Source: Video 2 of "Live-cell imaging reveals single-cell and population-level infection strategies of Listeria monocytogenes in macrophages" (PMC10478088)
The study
The authors infect mouse macrophages with fluorescent Listeria monocytogenes and follow individual bacteria by time-lapse confocal microscopy, to learn what decides the fate of each one.

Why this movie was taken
It follows a virulence-gene reporter in single bacteria during infection. RAW 264.7 macrophages (brightfield, grey) received wild-type-background bacteria at a low dose (MOI 0.25, one bacterium per four host cells) for 45 min, were washed, and were put in gentamicin, which acts on bacteria outside the cells. Time 0 is the addition of gentamicin. The bacteria carry a constitutive red protein (DsRed), which marks them, and GFP (green) driven by the promoter of actA, a gene controlled by the virulence regulator PrfA. Single merged panel; clock in hours at top left; scale bar 10 µm. The caption says 0-5 h, but the last usable frame reads 3.3 h. The frame interval of the movie is not stated.

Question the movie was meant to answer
Does actA promoter activity change in individual bacteria during infection, when and in which ones, and how does it relate to each bacterium's fate?

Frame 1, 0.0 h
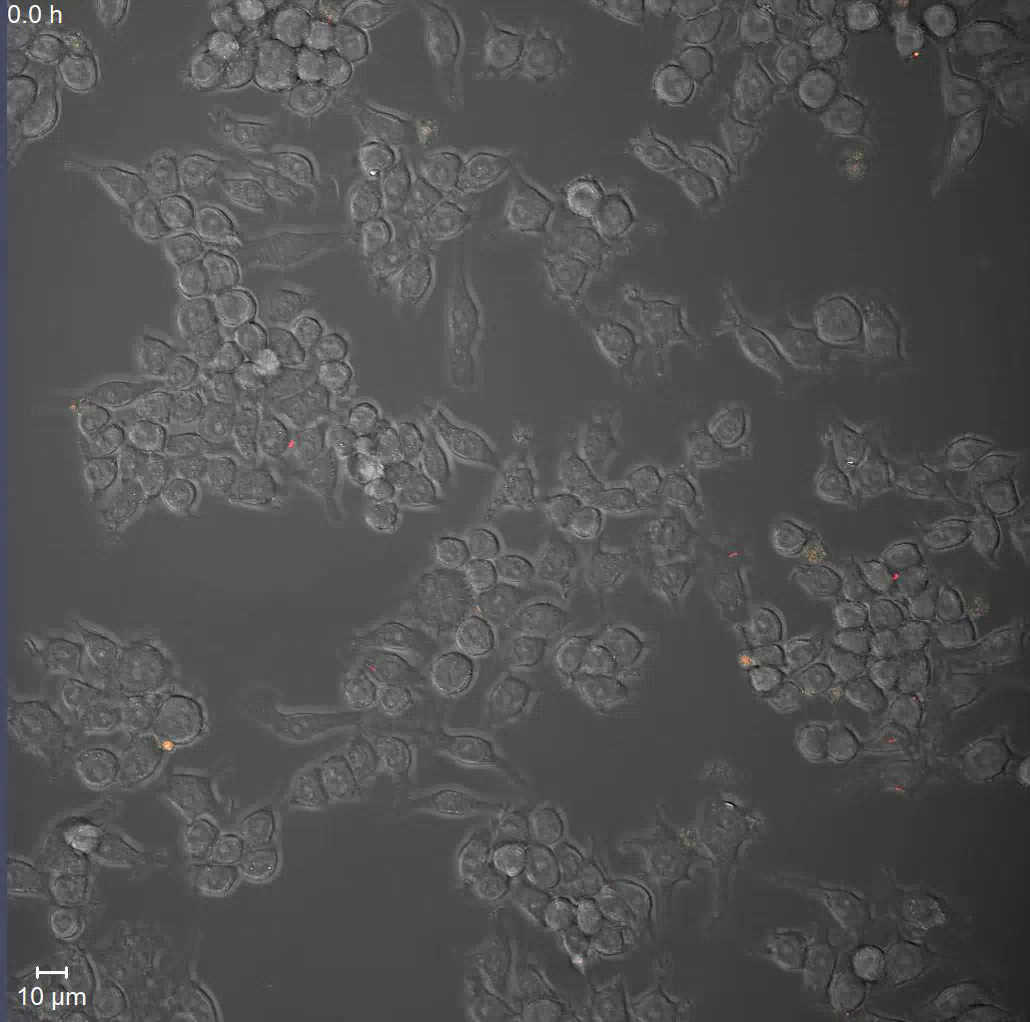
The system is a facultative intracellular bacterium meeting the phagocyte meant to kill it. RAW 264.7 macrophages engulf Listeria into phagosomes that acidify and fuse with lysosomes. From other work, Listeria escapes by secreting listeriolysin O and phospholipases, which breach the vacuole. In the cytosol, glutathione fully activates PrfA and actA transcription rises steeply (PMC4945081); ActA then recruits host Arp2/3 to build actin tails for movement and spread to neighbours. GFP from this promoter therefore reports strong PrfA activity, and so probably arrival in the cytosol, though GFP must be made and mature first and its stability would hide a later shutdown. Constitutive DsRed lets a bacterium be followed whether or not the promoter fires.

At the start of gentamicin, infection is sparse, as the low dose predicts: only a handful of compact DsRed-bearing rods or small clusters lie on or beside macrophages, in the large cluster, the right-hand cluster and an elongated macrophage beside the central cluster, and most cells carry none. Nearly all show DsRed without evident GFP, so actA is off or below detection, consistent with recent uptake into vacuoles, although the image cannot separate internalised from attached bacteria. One small body in the central cluster already gives weak signal in both channels and may be a bacterium whose promoter began to fire during the 45 min of infection. Speckled bodies with both signals elsewhere look like autofluorescent dying cells or debris, so mixed signal alone does not prove induction. The macrophages, rounded in clusters or spread and elongated, look largely healthy.

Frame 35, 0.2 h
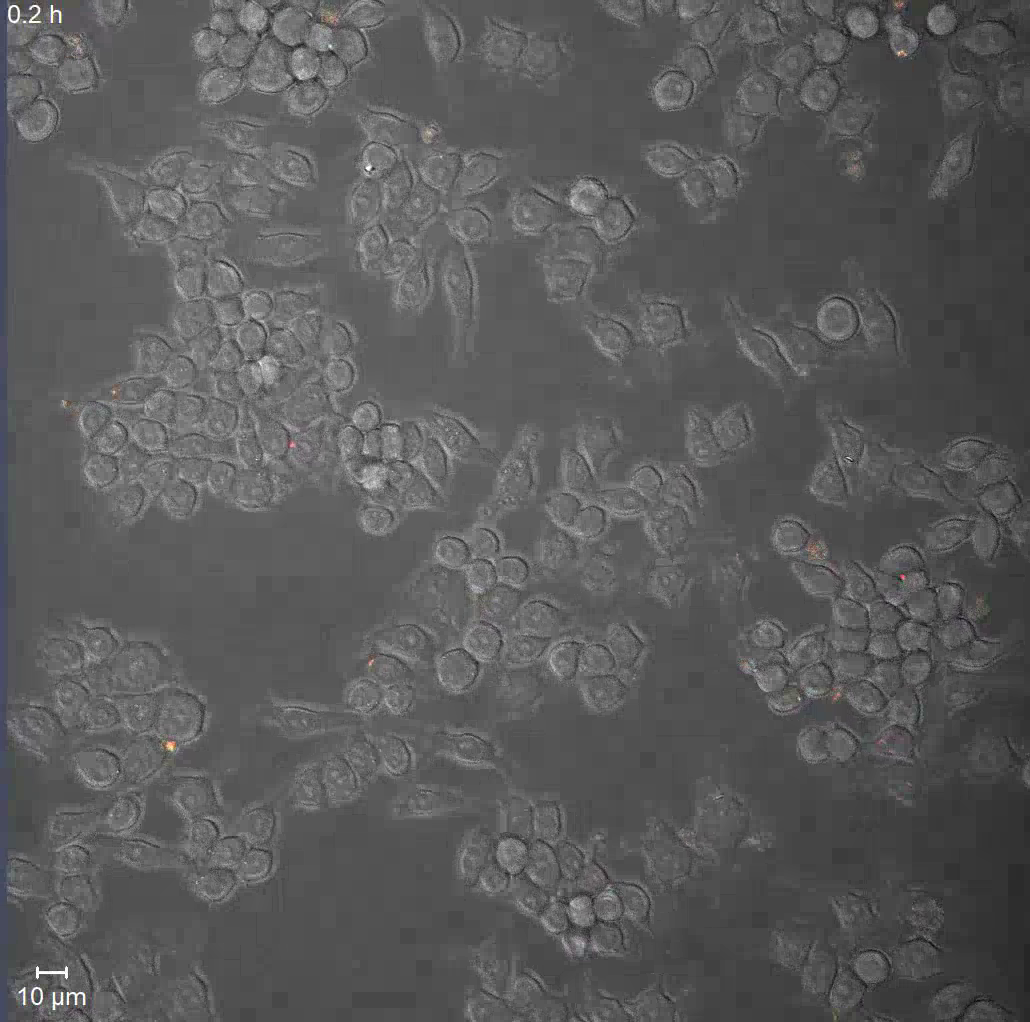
The infection is still in its early, probably vacuolar phase, while the macrophages carrying it crawl and change shape. The bacterium in the large cluster stays compact and DsRed-positive, keeps its place among its neighbours and shows no clear GFP. Other DsRed bacteria also persist where they were: in the right-hand cluster, in the gap to its left, and in the elongated macrophage beside the central cluster. They dim and brighten, as small bodies do when they tilt or drift through focus. None yet shows convincing GFP, and the faint mixed-signal body in the central cluster is too weak to judge, so there is no firm sign of strong PrfA activity at actA. A few minutes is short for escape, PrfA activation and GFP maturation, so silence does not prove that every bacterium is still enclosed.

Elongated macrophages shorten and several spiky cells draw in their processes, showing active cortical and adhesion remodelling, though this happens in apparently uninfected cells too and cannot be credited to Listeria. A new speck in an elongated cell at the large cluster's edge gives signal in both channels, as debris does, so it is not safe evidence of actA induction.

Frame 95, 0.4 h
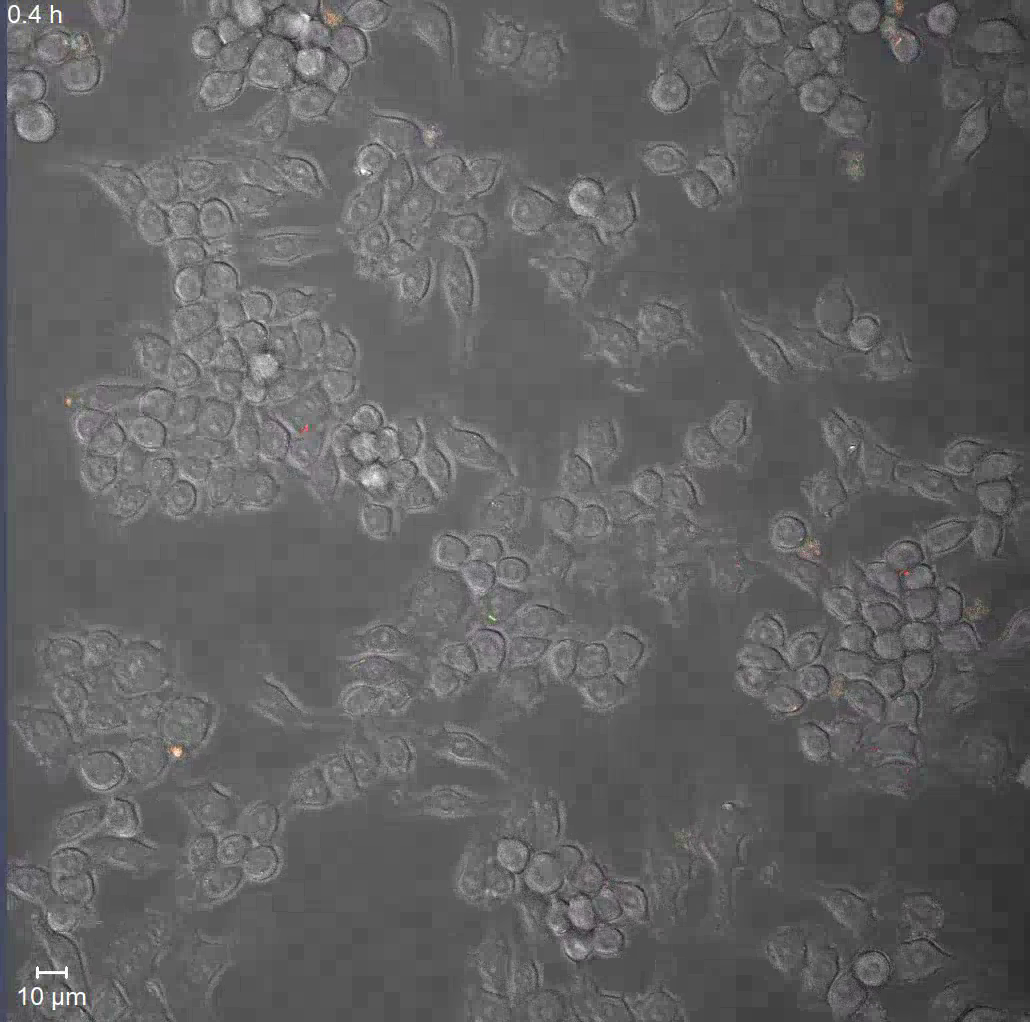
The first convincing actA-on bacterium has appeared: in the central cluster, where a weak body with both signals lay at 0 h, a rod becomes GFP-dominated at about 0.25-0.3 h and stays so at 0.4 h. If it is the same bacterium, the promoter has been rising since before gentamicin. Its rod shape and GFP-dominated signal set it apart from the speckled debris. Strong PrfA activity probably means it has reached the cytosol, plausible about an hour after infection began, although the vacuole is not visible. Because GFP must mature, transcription began earlier.

Induction is not synchronous. The DsRed-positive bacteria in the large cluster and the right-hand cluster remain without clear GFP, perhaps still enclosed, in an earlier stage of escape or damaged. The one in the elongated macrophage fades almost to nothing, which loss of focus could explain. The large-cluster bacterium has shifted several micrometres, which its moving host could explain, so this is not evidence of actin-based motility.

The round macrophage among the spread cells at upper right was in mitosis. It split into two daughters, one of which is already flattening, so apparently uninfected host cells continue to cycle.

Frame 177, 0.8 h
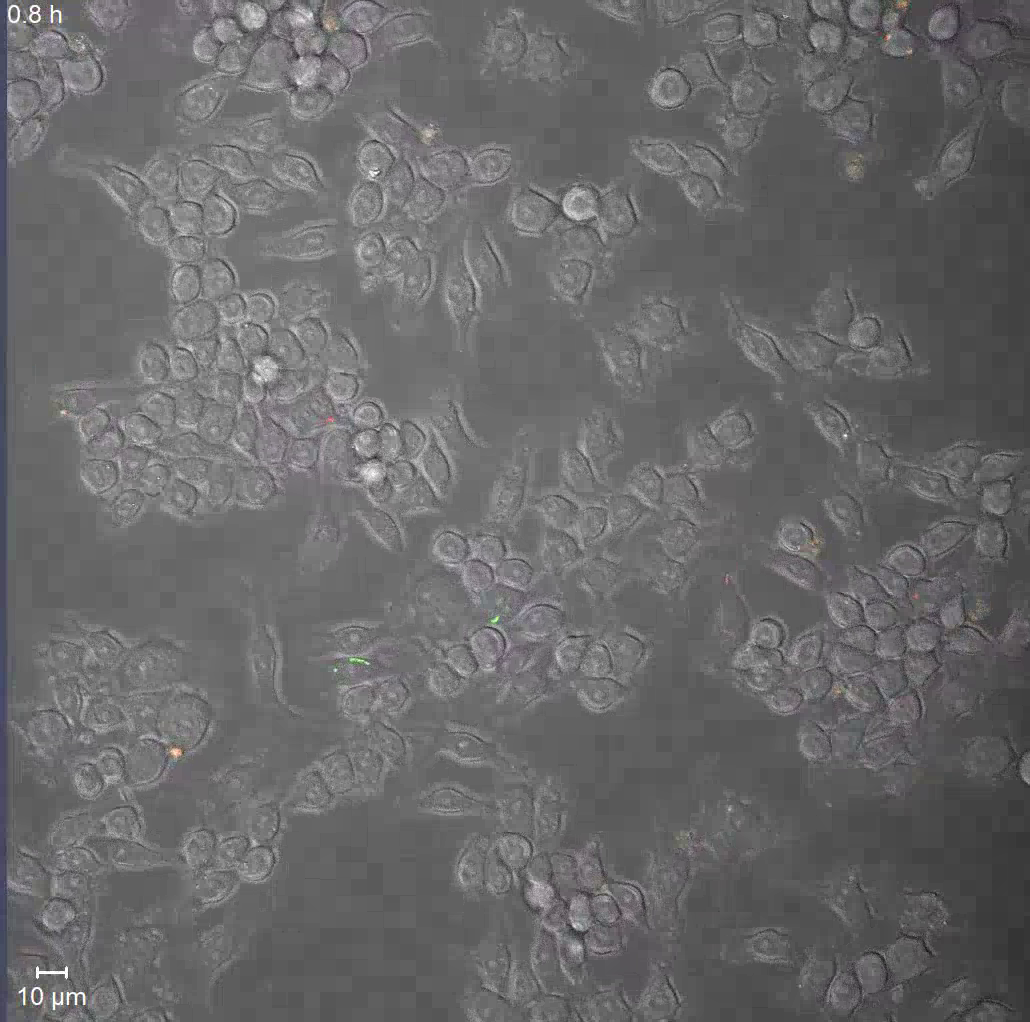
A second infection site has switched on actA, this time with the shift caught in progress. The elongated macrophage beside the central cluster has carried a DsRed rod since 0 h. After fading from view, a rod in the same cell reappears at about 0.45 h with both DsRed and GFP, and by about 0.7 h GFP dominates. This order, DsRed alone, then both, then mainly GFP, is what PrfA-driven transcription after escape to the cytosol should give, provided it is the same bacterium.

The signal there also lengthens into a curved chain about 6 µm long, with a separate spot nearby. That is longer than a typical single Listeria, so there are probably several bacteria. Growth and division could contribute, but so much in about 20 minutes suggests that neighbours also came into focus or became detectable.

The first actA-on rod stays bright and nearly in place, now bent, perhaps dividing; neither site clearly shows actin-based movement. A DsRed rod in the lower right-hand cluster begins to look mixed, but is too dim to call. The DsRed-positive bacterium in the large cluster has moved about 8 µm yet remains GFP-silent, so displacement does not track with induction. The macrophages at both actA-on sites still look intact, so induction has not visibly cost the host.

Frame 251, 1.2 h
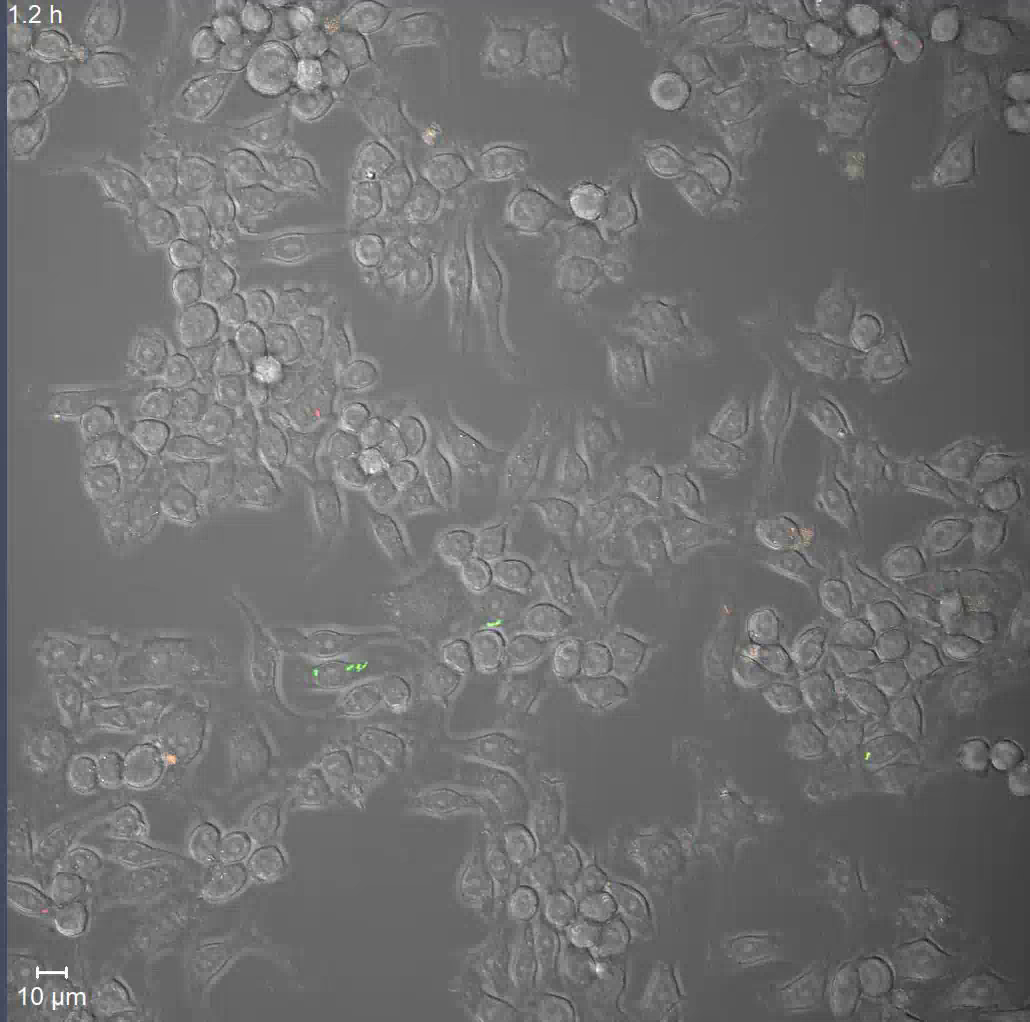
The cytosol-like, actA-on state is now sustained and probably supporting bacterial growth. Beside the central cluster, the GFP-bright chain has resolved into several short rods, and the separate bacterium has brightened, as expected if Listeria is dividing while PrfA stays active. Refocusing could contribute, so I would not count generations. The two groups separate gradually to about 13 µm while their macrophage spreads. That is far slower than the micrometres per minute known for actin-based motility, so host stretching could explain it. In the central cluster, the first actA-on rod lengthens, perhaps before division.

A third site has switched on low in the right-hand cluster. The DsRed rod there drops from view at about 0.8 h, and from about 0.9 h a rod some 5 µm away carries both DsRed and GFP, probably the same bacterium, now in the cytosol. It still shows both proteins at 1.2 h. Induction therefore remains staggered: the large-cluster bacterium shifts again but still lacks GFP, as does a DsRed rod now evident at the lower-left margin. A DsRed rod higher in the right-hand cluster, present since 0 h, fades to a trace without clear GFP, so it was cleared or left focus.

Hosts at the actA-on sites remain intact. At the right margin, an apparently uninfected macrophage rounds and divides into two daughters.

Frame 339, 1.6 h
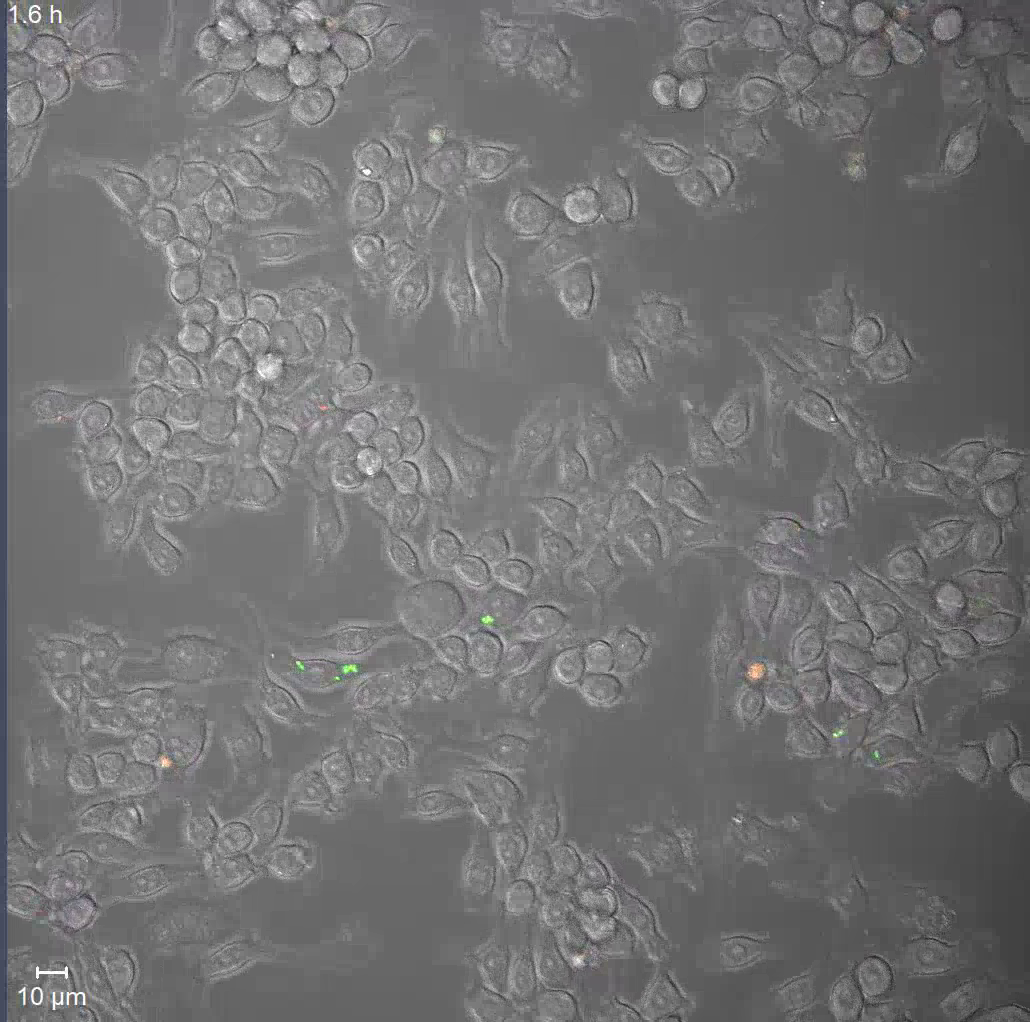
An actA-on bacterium has multiplied and its progeny have moved, apparently into a neighbouring macrophage. In the lower right-hand cluster, the single rod of the third site becomes two by about 1.25 h. Near 1.5 h one of these splits again, and its two halves leave one after the other along the same path, across what looks like the border with the next macrophage, then settle together about 14 µm from the bacterium left behind. Each covers 7-11 µm in under two minutes, about 6 µm per minute. That is close to the average of 4-6 µm per minute for ActA-driven motility in cell extract (PMC2699634), and nothing in their hosts moves so fast, so actin-based spread is the best explanation, although no tail is resolved. The new GFP-bearing pair therefore reflects spread, not a fresh induction.

Established bacteria keep their GFP. Beside the central cluster, one group is now two-lobed, another is a thicker clump with a small spot nearby, and they lie about 16 µm apart, consistent with growth inside a spreading host. The first actA-on rod has become a compact clump, perhaps daughters lying side by side.

The large-cluster bacterium remains GFP-silent after more than 1.5 h in gentamicin. The DsRed rod left of the right-hand cluster fades without ever showing clear GFP, so it was killed or left focus.

One macrophage beside the first site is now large, round and smooth-edged, either swelling or preparing to divide. At upper right, an apparently uninfected rounded macrophage divides.

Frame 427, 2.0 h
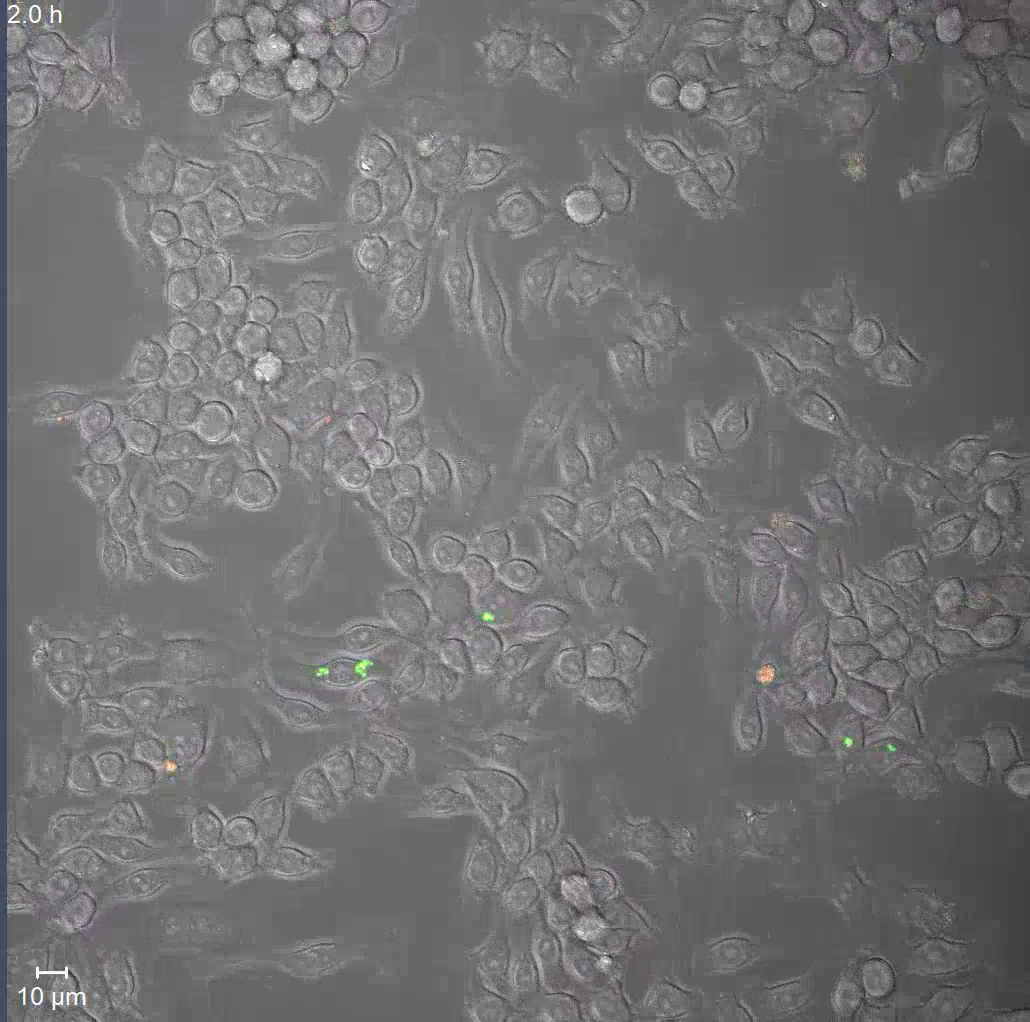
The infection is now expanding from bacteria already induced: no new site appears, while GFP-bearing clumps beside the central cluster grow thicker and brighter. They now lie on either side of what looks like the nucleus of one elongated macrophage, consistent with continued cytosolic growth under sustained PrfA activity, though refocusing may add to it. Their separation falls from about 16 to 13 µm as that cell shortens, which supports host shape rather than actin-based motility as the cause of their earlier separation.

The first actA-on site stays compact, with no clear increase in size. The two groups in the right-hand cluster, progeny of one rod, remain GFP-dominated and about 14 µm apart, so the fast movement seen near 1.5 h was a brief episode. By contrast, the large-cluster bacterium shifts several micrometres but is still DsRed-dominated after 2 h; it may be enclosed or damaged. A small body at that cluster's left edge gives weak signal in both channels and hardly changes, so it may be debris.

The large smooth macrophage beside the first site pinches in two at about 1.7 h and its daughters begin to flatten, so it was in mitosis. The actA-on hosts show no obvious lysis.

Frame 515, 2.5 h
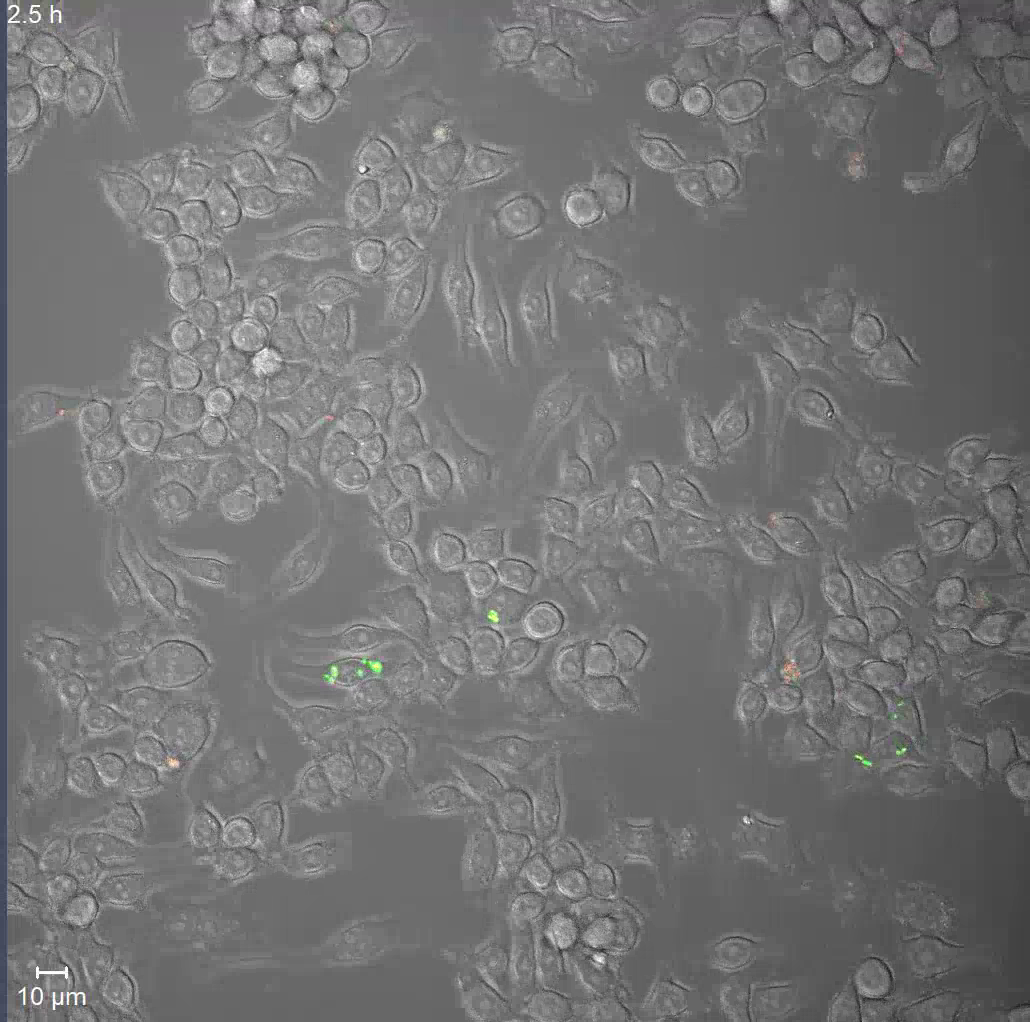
The actA-on bacteria are multiplying and beginning to spread out. In the elongated macrophage beside the central cluster, the two GFP-bright clumps become several clumps and spots lining the nucleus, fitting continued growth in the cytosol, though refocusing may reveal some. The first actA-on site only becomes larger and two-lobed.

In the right-hand cluster, one compact spot becomes short rods lying end to end, about 5 µm overall, probably after division. From about 2.3 h a small GFP-bearing spot lies roughly 15 µm from the neighbouring group, in what looks like the next macrophage, and at about 2.4 h that group breaks into separate bacteria while another spot appears about 11 µm to its side. Given the fast movement seen here near 1.5 h, actin-based movement or spread is likely, but these transits were not caught; refocusing remains possible.

The large-cluster bacterium still shows DsRed without clear GFP after 2.5 h, so delay alone looks less likely than persistent confinement or damage.

Actively infected hosts show no obvious lysis. Nearby, two rounded macrophages in the large cluster divide, and one beside the first site has rounded, probably for mitosis.

